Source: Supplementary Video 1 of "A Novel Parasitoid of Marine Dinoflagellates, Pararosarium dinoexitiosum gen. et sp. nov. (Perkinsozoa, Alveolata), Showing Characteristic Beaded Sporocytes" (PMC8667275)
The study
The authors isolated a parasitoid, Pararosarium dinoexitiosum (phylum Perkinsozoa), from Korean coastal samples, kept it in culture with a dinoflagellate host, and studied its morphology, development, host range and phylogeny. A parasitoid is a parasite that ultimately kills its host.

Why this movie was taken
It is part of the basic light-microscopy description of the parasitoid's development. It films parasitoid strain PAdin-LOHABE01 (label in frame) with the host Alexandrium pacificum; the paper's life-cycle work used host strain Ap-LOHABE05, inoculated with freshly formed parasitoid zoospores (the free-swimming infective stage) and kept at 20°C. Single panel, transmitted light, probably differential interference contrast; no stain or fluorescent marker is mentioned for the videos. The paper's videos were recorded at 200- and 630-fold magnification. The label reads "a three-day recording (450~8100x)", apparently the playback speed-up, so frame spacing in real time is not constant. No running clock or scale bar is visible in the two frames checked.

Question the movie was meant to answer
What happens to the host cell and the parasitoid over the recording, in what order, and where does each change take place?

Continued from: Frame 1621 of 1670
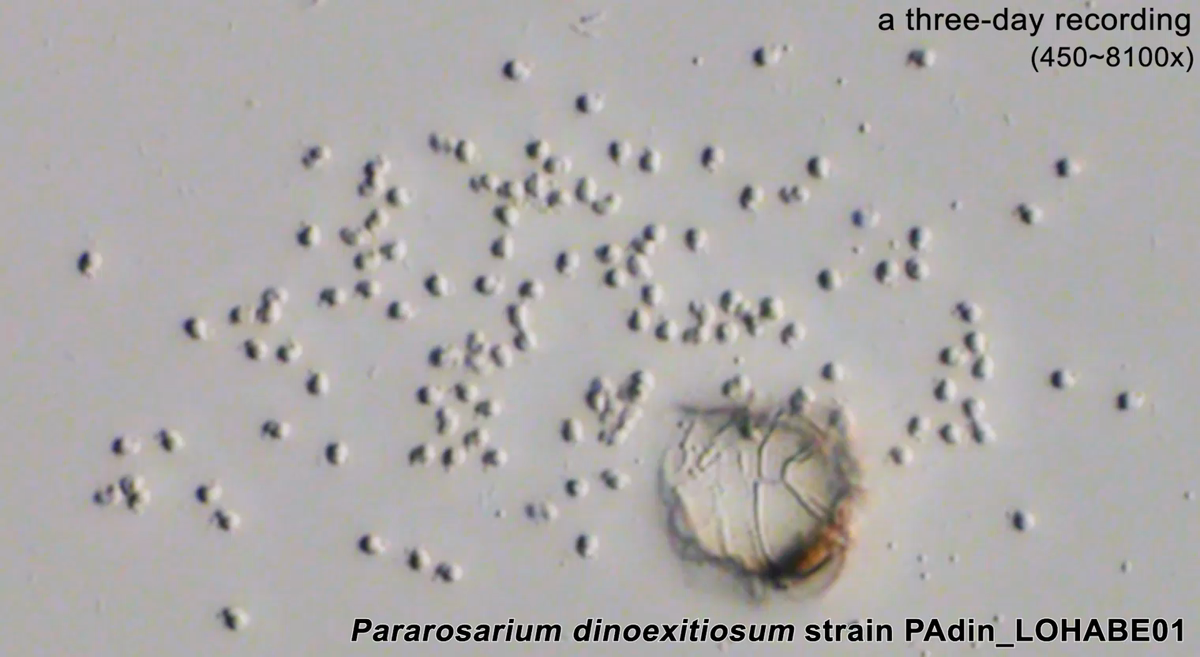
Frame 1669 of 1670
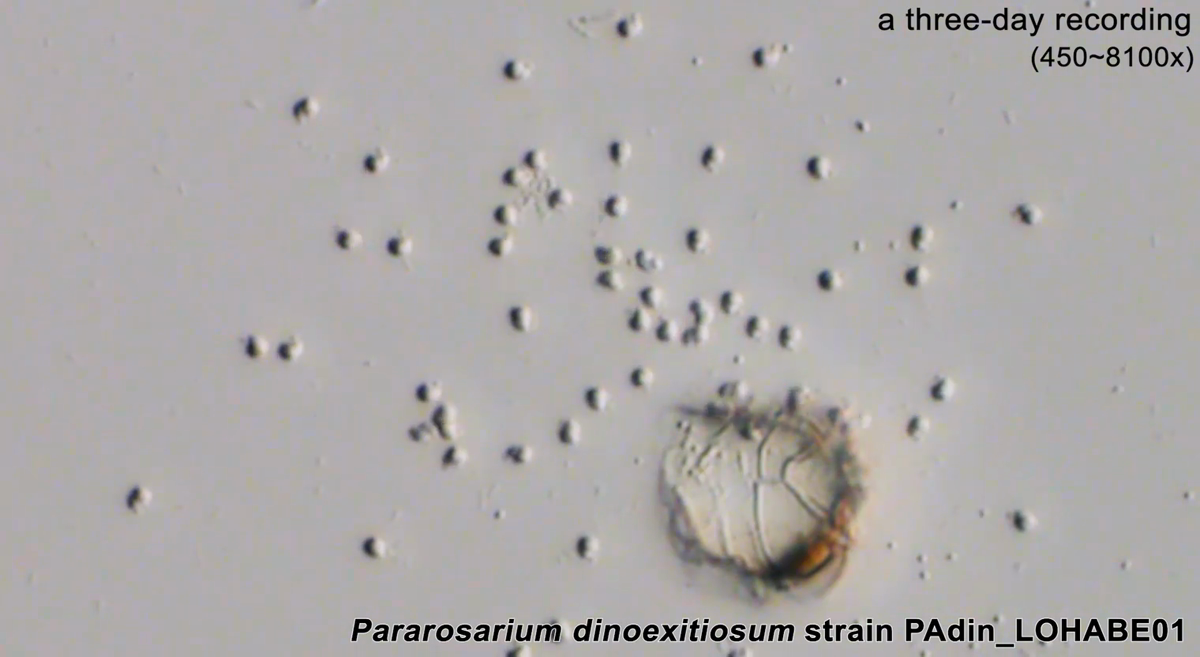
The parasitoid continues to disperse: its cells leave one by one or in small groups, cutting those in view from about 120–130 to roughly 55. Many remaining cells hold their exact positions while close neighbours vanish, so a current is again unlikely. Motility gains support from the cluster beside the shell, which opens into a V, stretches into a strand, shifts along the shell and is gone by the end except for a few single cells. Its cells probably beat flagella while still stuck together. A few single cells also appear in new places around the edge, so some swimmers may settle again.

At least one settled cell carries a faint, hair-like filament about as long as the cell is wide, with a shorter one on the opposite side. It persists through most of the interval and is probably a flagellum, as zoospores of a related parasitoid bear two (PMC5609580); most cells are too small or fast to show any.

A granular patch persists as its ring of cells thins out, perhaps leftover adhesive or a broken cell. The stragglers may be maturing late, or attached to the glass.

The shell and its residue stay behind. Overall, feeding and growth occur inside the host, whereas exit is followed by all the visible multiplication and release outside; infection of a new host is not shown.

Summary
*Pararosarium* feeds inside its host, then multiplies outside it. Without a running clock and with variable playback speed, I can time events only by frame within the three-day label. A trophocyte appears by frame 213, breaks up the *Alexandrium* plastids and fills the covering by frame 425. The parasitoid squeezes out through a gap by frame 601. The recording then dissolves to a second host, so the sequence is a composite. This parasitoid exits around frame 757, leaving a lining and orange-brown residue, and rounds up. By frame 821 it has divided in two, and repeated binary fission follows, each cell pinching across its long axis: about thirty cells by frame 989, near 128 by 1105, and at most 512 by 1409, or nine doublings including the first. Overlap hides the true total, and at least one small cell divides once fewer. Daughters shrink each round, as expected of cleavage without feeding. They stay joined tip to tip in folding, bead-like rows, probably two strands descended from the first two cells. By frame 1621 the rows fall apart, and only about 55 cells remain at frame 1669; the others probably swam off as zoospores.

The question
The movie answers clearly for the middle of development and only partly for its two ends. Inside the host, the trophocyte grows and host contents disappear (frames 1–425). The parasitoid then leaves as one body (601, 757, early 821). Visible division begins only outside, next to the spent shell (821), and continues there in chains (865–1409) until the cells separate and disperse (1621–1669). The host is reduced to a shell with residue. Zoospore entry is not shown, nuclear division could have begun unseen inside, flagella are at best a faint filament on a settled cell, and no new infection is filmed. Because two hosts are joined, one parasitoid is not followed throughout.

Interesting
First, sister lineages inherit delays in division. Early rounds are nearly synchronous, but late-born pairs at frame 921 still lag at 953, and new late cells keep arising. Some sixth-round fissions are visibly unequal (1105), and a small terminal cell misses the seventh round, divides late and then stops (1213–1409). This suggests cell-autonomous clocks influenced by cell size; I am fairly confident of the delays, less so of the size effect. Lineage tracking at constant frame intervals, with volumes and a live DNA stain, would test it.

Second, tip contacts mostly withstand repeated folding (953–1213), then fail almost everywhere by frame 1621, without a further full round of division. Adhesion may be switched off as zoospores mature; I am moderately confident, since focus hides some links. Electron microscopy of contacts before and after separation could reveal bridges or glue, and protease treatment could test whether protein holds them.

Third, a pale space opens in the body during both exits (601, 757) and, in the second, vanishes afterwards (821). It might be a vacuole whose water uptake helps to push the parasitoid out; confidence is low. Membrane dyes would identify it, and raising external osmolarity should slow exit if pressure drives it.

